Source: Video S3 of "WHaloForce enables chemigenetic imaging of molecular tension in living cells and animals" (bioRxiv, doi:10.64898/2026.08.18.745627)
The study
The authors insert the sensor into force-bearing proteins, including vinculin, a focal adhesion protein. A tryptophan in the sensor quenches a bound dye; force is meant to relieve quenching and lengthen the dye's lifetime.

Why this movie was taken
It shows one spontaneously beating human iPSC-derived cardiomyocyte expressing Vin-cpH, the control version of the vinculin sensor without the quenching tryptophan, labelled with JFX554-HaloTag ligand. A companion movie shows the sensor itself (Vin-WF). Vinculin marks focal adhesions, called costameres in these cells. Colour is intensity-weighted mean lifetime (blue 2.8 to red 3.8 ns). Left: raw lifetime in real time, clock 0 to 33.8 s, scale bar 5 µm; such series were taken at about 6 frames per s. Right: average over 38 beat cycles (0.87 s each), showing only the brightest 25% of pixels. Bottom: contraction signal (cyan, from frame-to-frame intensity differences) and lifetime (magenta, ± SEM) over one averaged cycle; a moving vertical line marks the current phase.

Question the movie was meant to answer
How, if at all, does the control's lifetime vary over the beating cycle?

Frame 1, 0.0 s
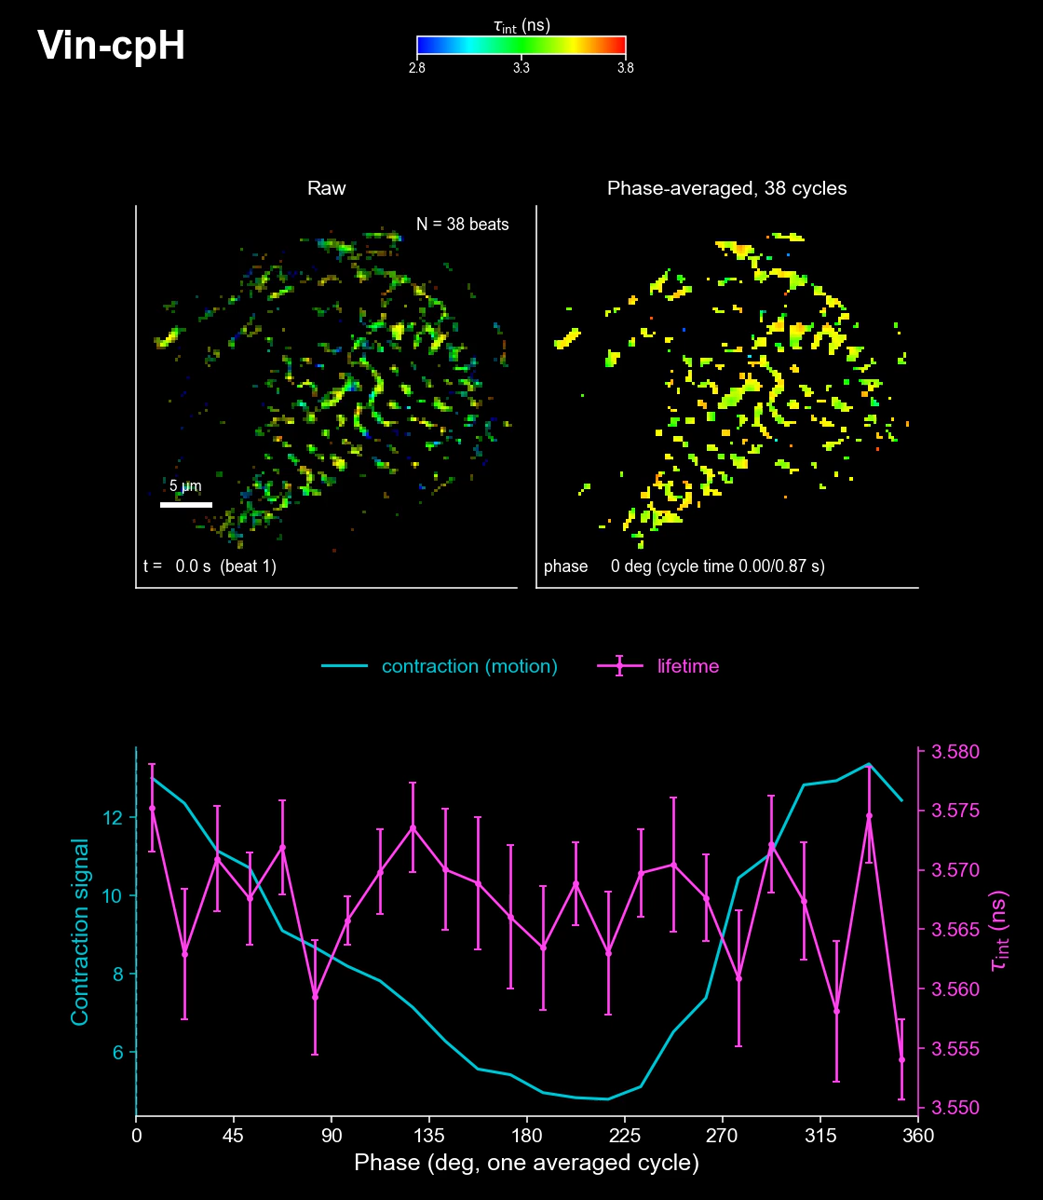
This cardiomyocyte grips its substrate through costameres, where integrins and talin connect the membrane to the sarcomeres. Vinculin reinforces that link: its head binds talin and its tail binds actin, so each calcium-triggered contraction should pull on it. In Vin-cpH, the dye sits in the same protein but has no tryptophan to quench it, so load on vinculin should leave its lifetime unchanged. Any beat-locked change would instead point to motion, focus shifts or the dye's local environment, which would also complicate readings from Vin-WF.

Vinculin is concentrated in short streaks and curved ribs across the cell body, with separate elongated adhesions toward the edge, leaving little signal between them. Single-frame lifetimes are patchy, probably because each pixel collects few photons; averaging 38 beats brings most adhesions to a similar value, roughly 3.5–3.6 ns.

The averaged cycle starts near peak motion. Because that signal measures frame-to-frame change, it tracks how fast the cell moves rather than its tension. Motion then falls almost threefold to a quiet interval near 215° and rises again, while lifetime wanders within about 0.02 ns with no matching wave. Its highest and lowest points are neighbours across the cycle boundary, which suggests scatter more than a mechanical response.

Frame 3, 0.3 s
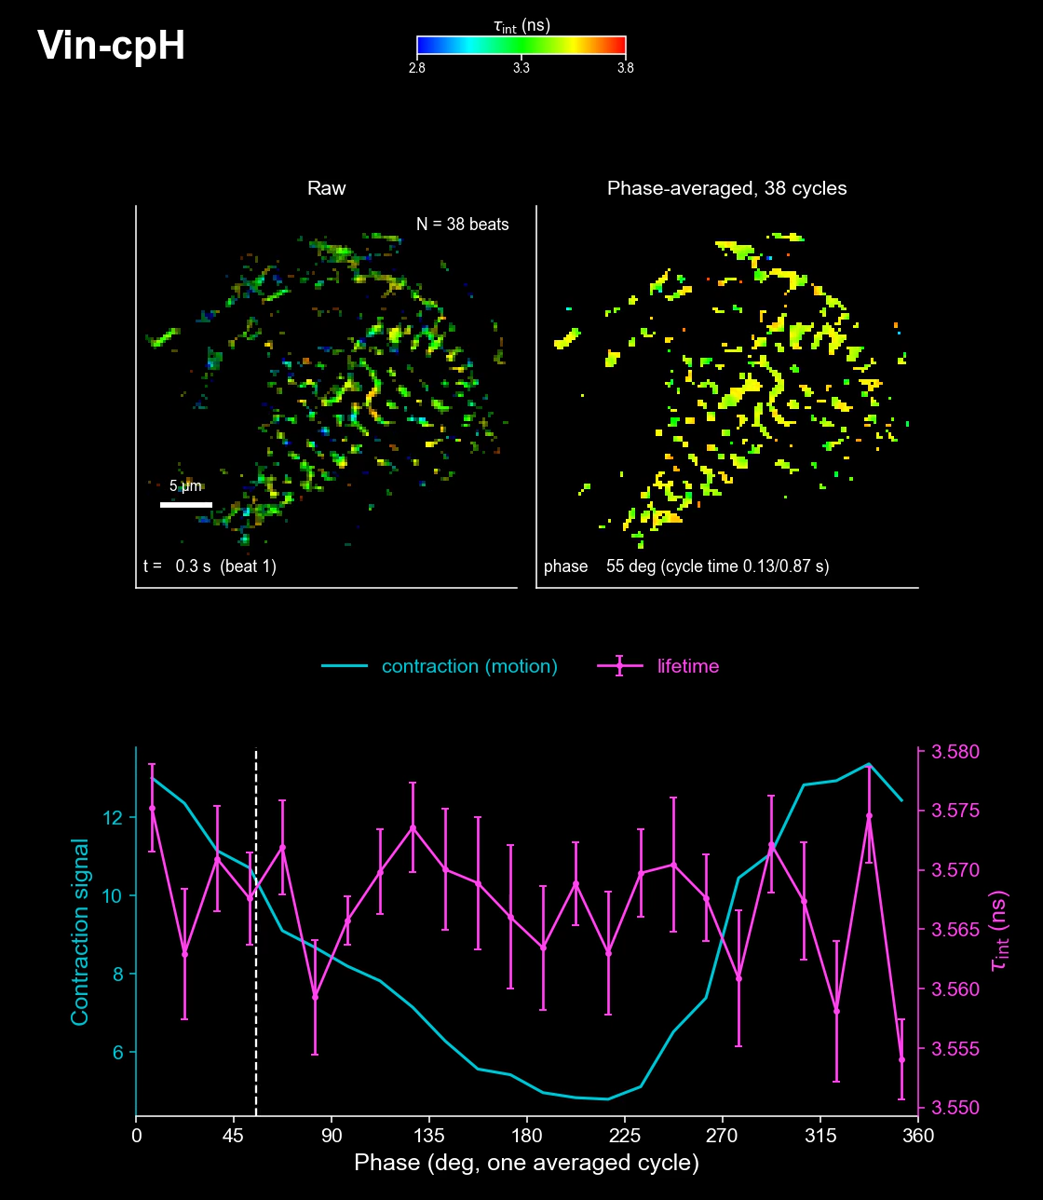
The live cell contracts during this third of a beat. Between 0.0 and 0.3 s, adhesions in the lower lobe are drawn about 0.35 µm toward the cell body and those on the upper edge move inward by a similar distance, while the central curved ribs shift by less than 0.2 µm. Opposed inward movements like these fit sarcomere shortening that pulls on the costameres. The outlying left adhesion instead moves almost 0.5 µm outward, perhaps because it is pulled by part of the cell, or a neighbour, beyond the field.

The control dye gives no clear sign that motion changes its environment. In the averaged cycle, motion falls from about 13 to 10.5 by 55°, while lifetime dips from 3.575 to 3.563 ns and recovers to about 3.568 ns, steps of roughly one to two combined SEMs with no steady decline. One central rib reads a longer lifetime live, but its beat-averaged value barely changes, so photon noise is likelier than vinculin loading.

The averaged cycle is already slowing while the live cell is shortening, so the two maps do not show the same moment of the beat.

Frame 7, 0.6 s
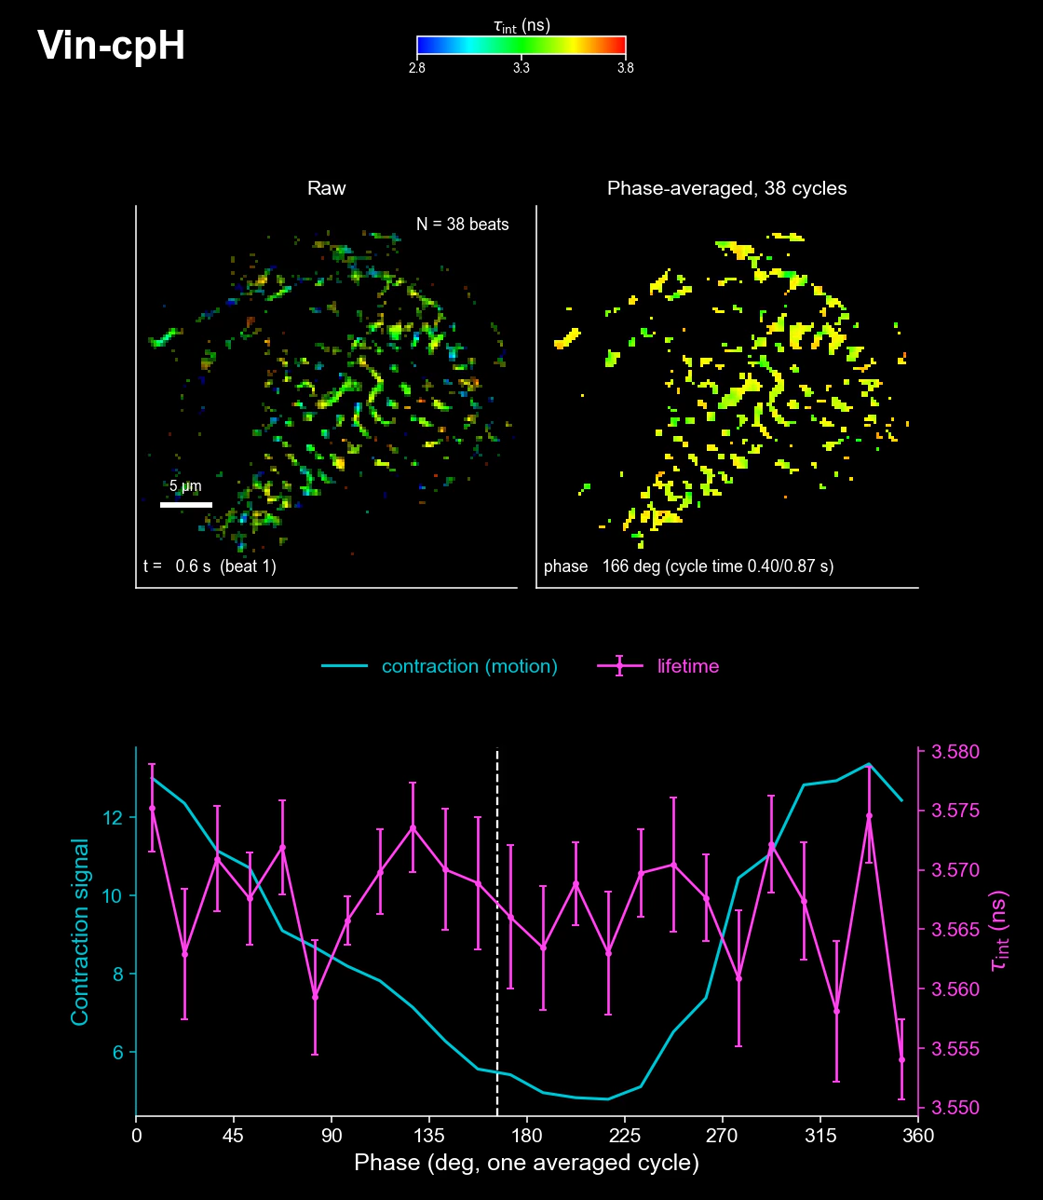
The live cell is relaxing, but not everywhere at once. By 0.6 s the lower lobe is back where it began, while the upper-edge adhesions are still drawn in by about 0.4 µm and the left adhesion is still displaced outward. Line-by-line scanning can account for roughly 0.1 s of such a difference; the rest could mean that the upper region holds its contraction longer or recoils more slowly.

The averaged cycle is at a different point, settling into its quiet part: motion falls from about 10.5 to 5.5 between 55° and 166°. This is probably late relaxation, when calcium returns to its stores and crossbridges detach, so the load on costameres should be easing. Sampling at about 6 frames per s probably merges the shortening and relaxing movements into one broad hump.

The control dye does not follow this decline. Its lifetime dips to 3.559 ns near 83°, climbs to about 3.574 ns at 128° and eases to about 3.567 ns, while motion only falls. The climb is roughly two combined SEMs, so a small real shift is not excluded. Live, the central rib that read long and the outlying left adhesion both now read shorter, while their averaged values barely move, which supports photon noise over vinculin loading.

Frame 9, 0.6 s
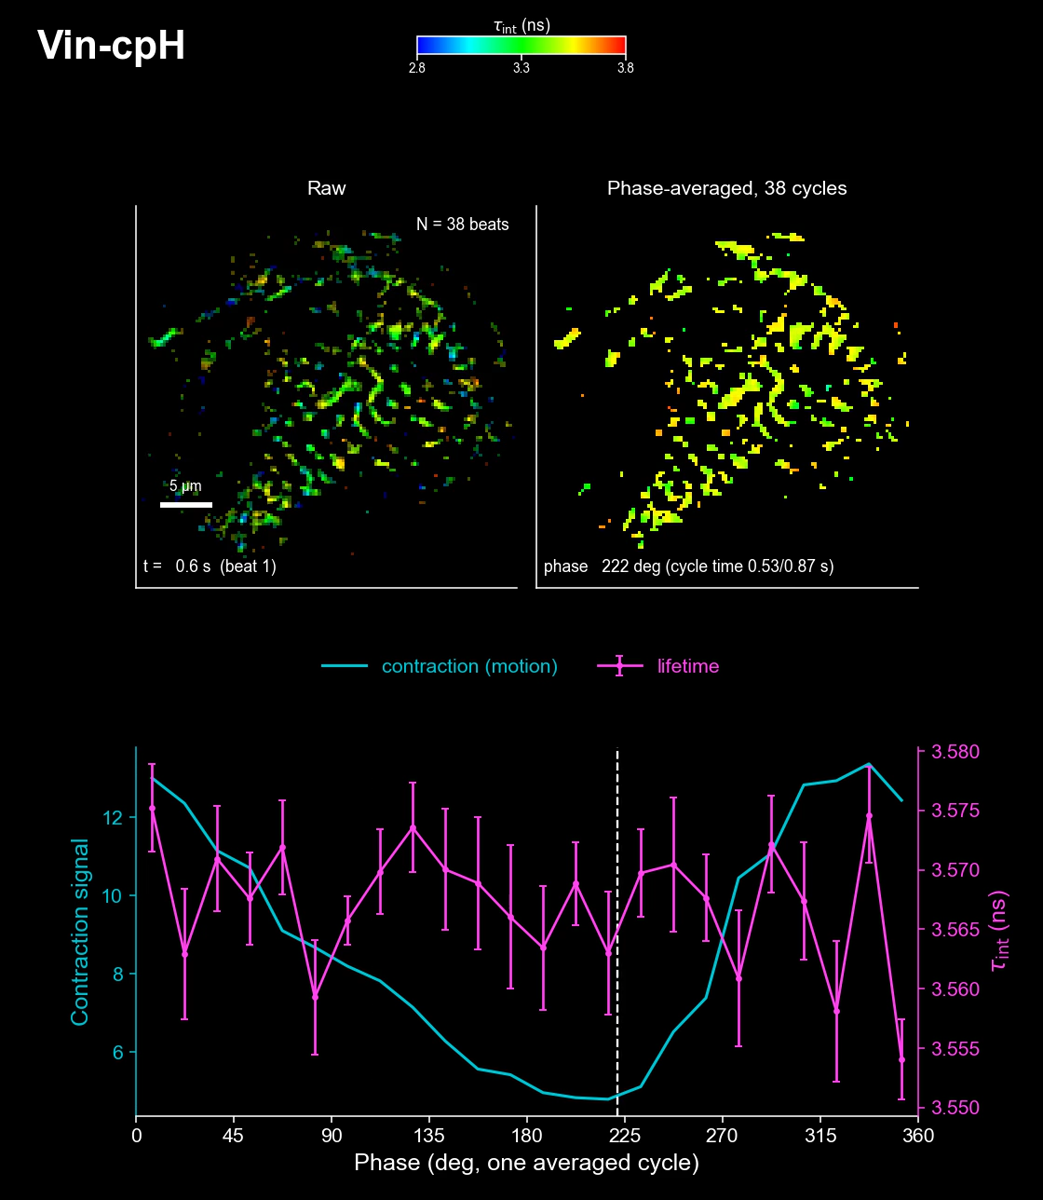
In the averaged cycle the cell reaches the quietest part of its beat: motion eases from about 5.5 to a minimum near 4.8 at 217° and has just begun to turn up at 222°. This is probably diastole, with calcium low, few crossbridges attached and costameres carrying mainly the cell's resting tension, although stillness alone cannot exclude a held contraction. The minimum is above zero, probably because photon noise also makes successive images differ.

The control dye does not settle to a distinct resting value. Its lifetime moves only between about 3.563 and 3.569 ns, within the error bars, and averages roughly 3.566 ns, about the same as across the fastest-moving phases. The points scatter more in those phases, perhaps because adhesions shift across pixels, but their mean does not move. A few isolated peripheral pixels read longer at 222° while the central ribs hold steady, which fits noise.

The live image is unchanged from 0.6 s: its upper-edge and left adhesions are still displaced, so it is not a picture of this quiet phase.

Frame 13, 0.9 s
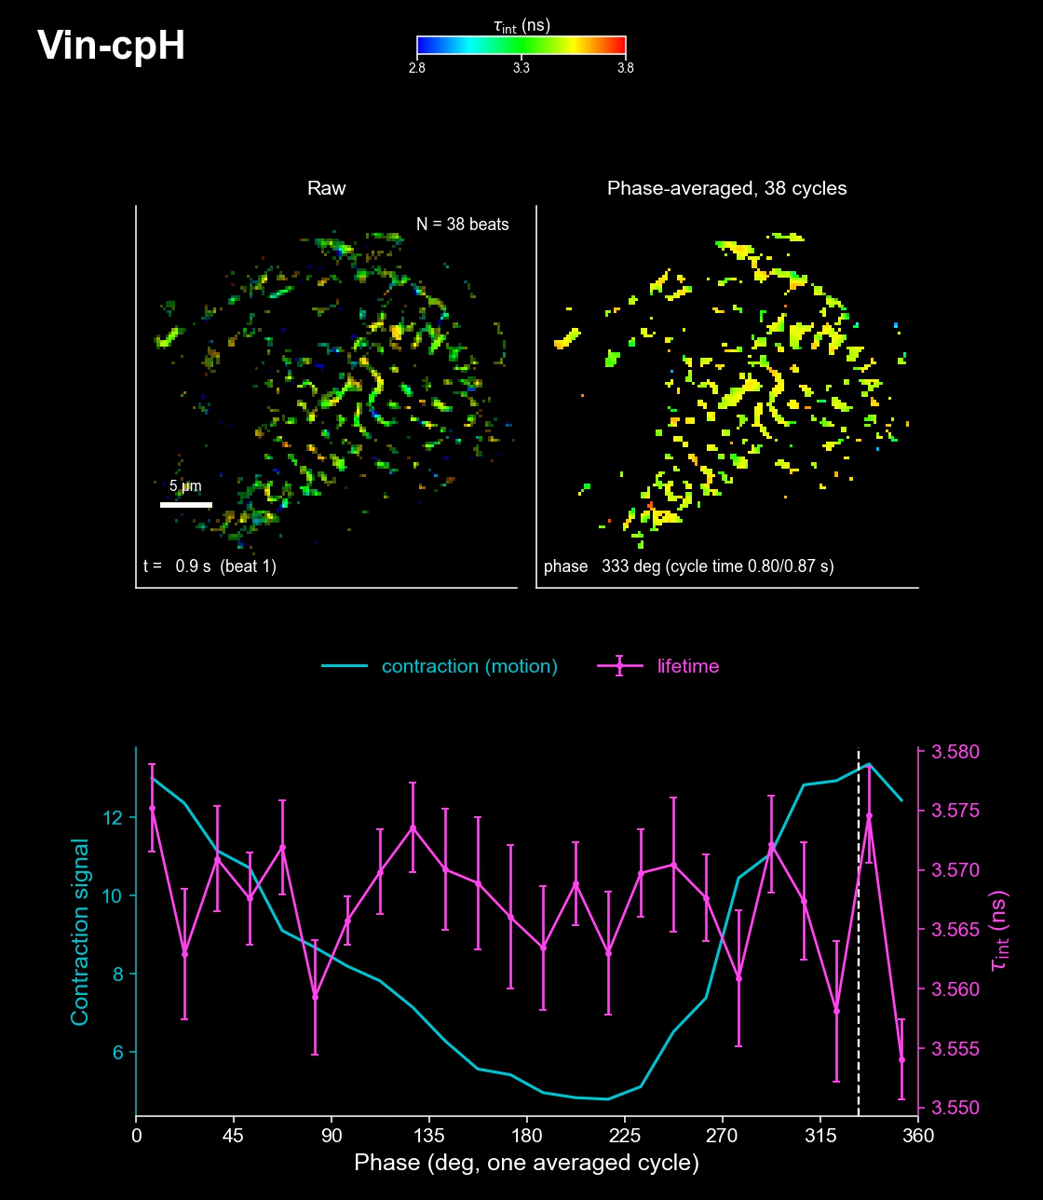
The live cell finishes its first relaxation. By 0.8 s the outlying left adhesion has returned inward to its starting place, and by 0.9 s the upper-edge adhesions have too, so the adhesions recover fully after about half a micrometre of movement. That places live contraction around 0.3 s and rest around 0.0 and 0.9 s.

The averaged cycle meanwhile shows the next beat starting: motion more than doubles, from about 5 at 222° to 13 at 333°, climbing fastest near 270°. Calcium release and crossbridge attachment probably drive this shortening, pulling harder on talin and vinculin. The averaged map therefore runs about half a cycle out of step with the live one.

The control dye shows no matching rise. Its lifetime falls to about 3.561 ns at 277°, recovers to 3.572 at 292°, drops to 3.558 at 322° and rebounds to about 3.575 at 337°. Its mean during this rise, about 3.567 ns, matches the quiet phase. These reversals occur between phase points about 36 ms apart, faster than the roughly 170 ms frame interval could resolve in one beat. Sampling scatter is therefore likelier than repeated loading and unloading of vinculin.

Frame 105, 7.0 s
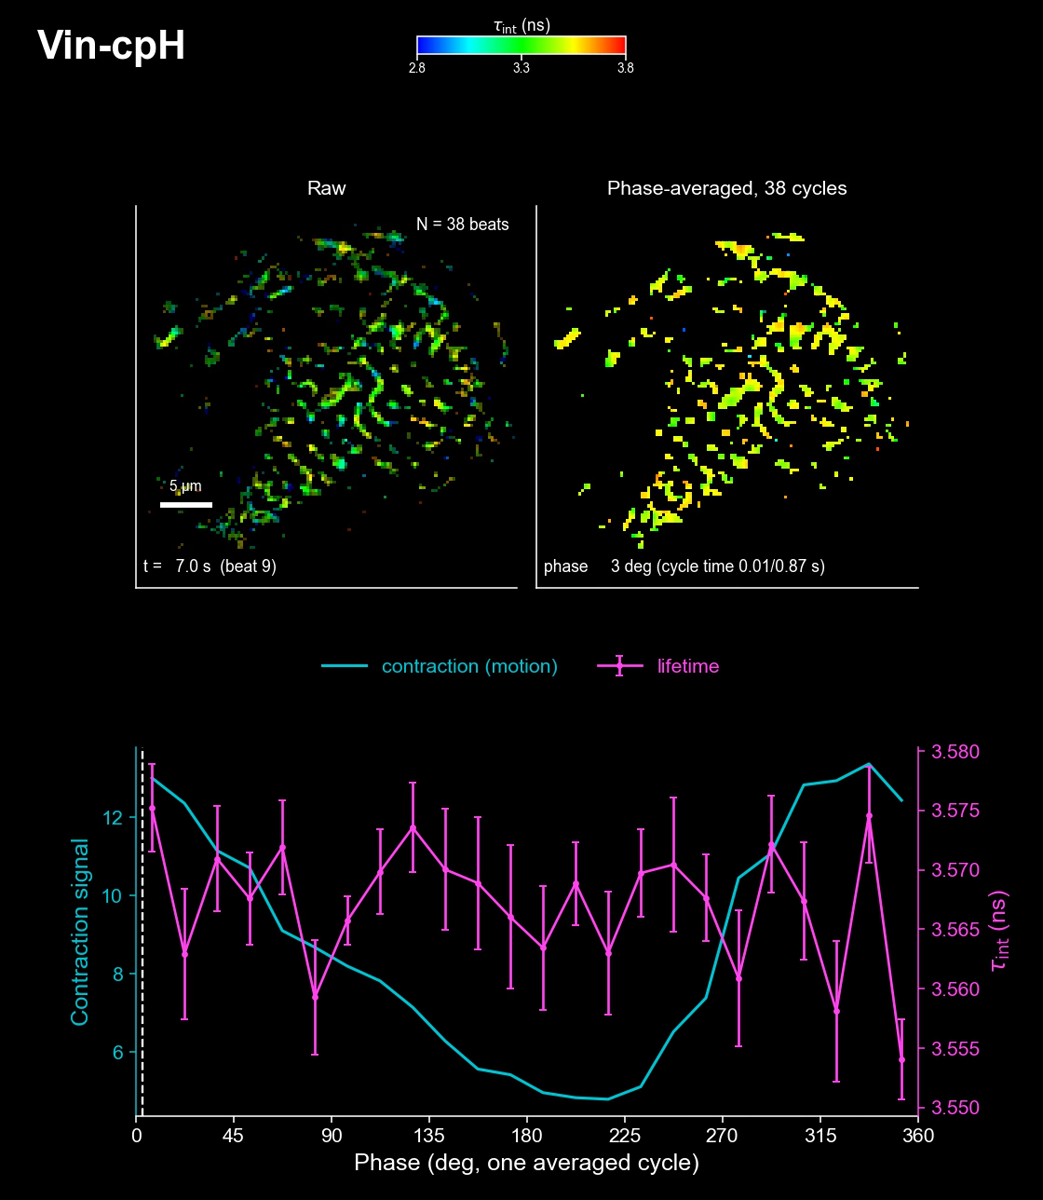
The cell has gone through about seven more beats without visibly remodelling its grip. Each time, lower-lobe and upper-edge adhesions are pulled inward and return, and at 7.0 s the cell is at rest again with its central ribs, upper-edge band and outlying left adhesion in much the same arrangement. The repeated excursions fit a steady rhythm of about 0.87 s. In fibroblast adhesions vinculin turns over at about 0.018 per s, a half-time near 40 s (PMC12088951), so many of the same molecules could still be bound, but a stable pattern does not show that.

The control dye shows no obvious drift: live lifetimes remain patchy, and most averaged adhesions still read near 3.57 ns. The averaged cycle has only replayed, so it is not independent confirmation.

One feature stands apart from the scatter: lifetime jumps from about 3.554 ns at 352° to 3.575 ns at 7°, roughly four combined SEMs. The error bars may understate the scatter, or fast motion may add to it. Because motion is similarly high at both points, this still does not look like a smooth response to load.

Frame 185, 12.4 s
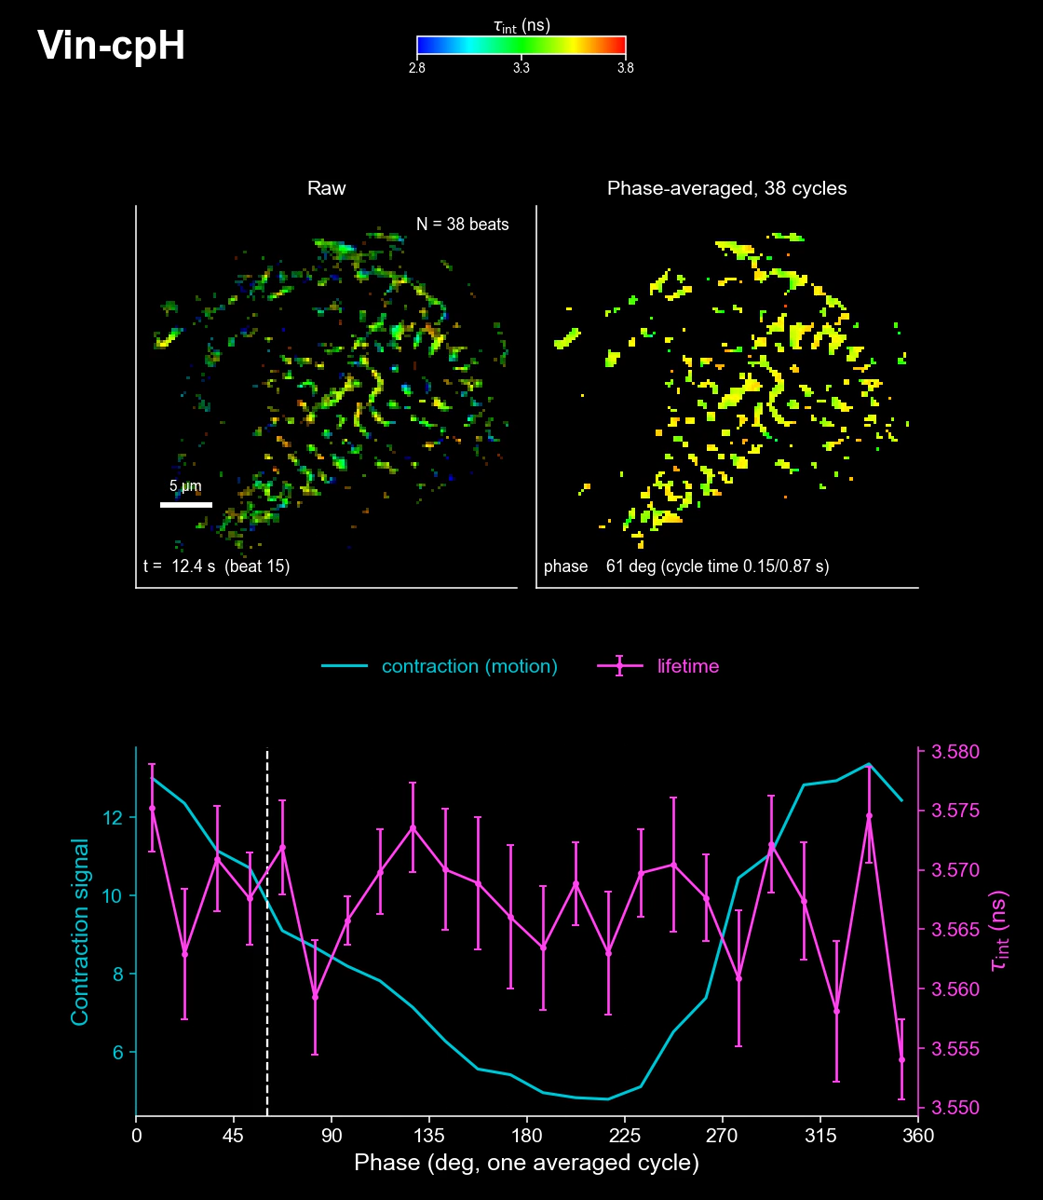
The cell keeps beating on the same set of adhesions: after about six more beats, its central ribs, upper-edge band and outlying left adhesion persist, with no clear growth, loss or net slippage. Costameres seem to deform and recover with each beat rather than rebuild. The beat just before 12 s shows how. Around 11.7 s the lower lobe and the upper edge are pulled inward while the left adhesion is displaced outward by nearly half a micrometre; at 11.9 s the lobe is back but the left adhesion is still out, and by about 12.1 s all are at rest. The outward position of the left adhesion is thus brief and coincides with contraction, while its inward position is the resting one.

That adhesion reads shorter at 11.7–11.9 s, as it did at 0.6 s, which invites a force reading. But the control has no tryptophan quencher to respond, and the averaged map shows no lasting dip there. Photon noise or shifting pixels are likelier. Most averaged adhesions still read near 3.57 ns, without evident drift.

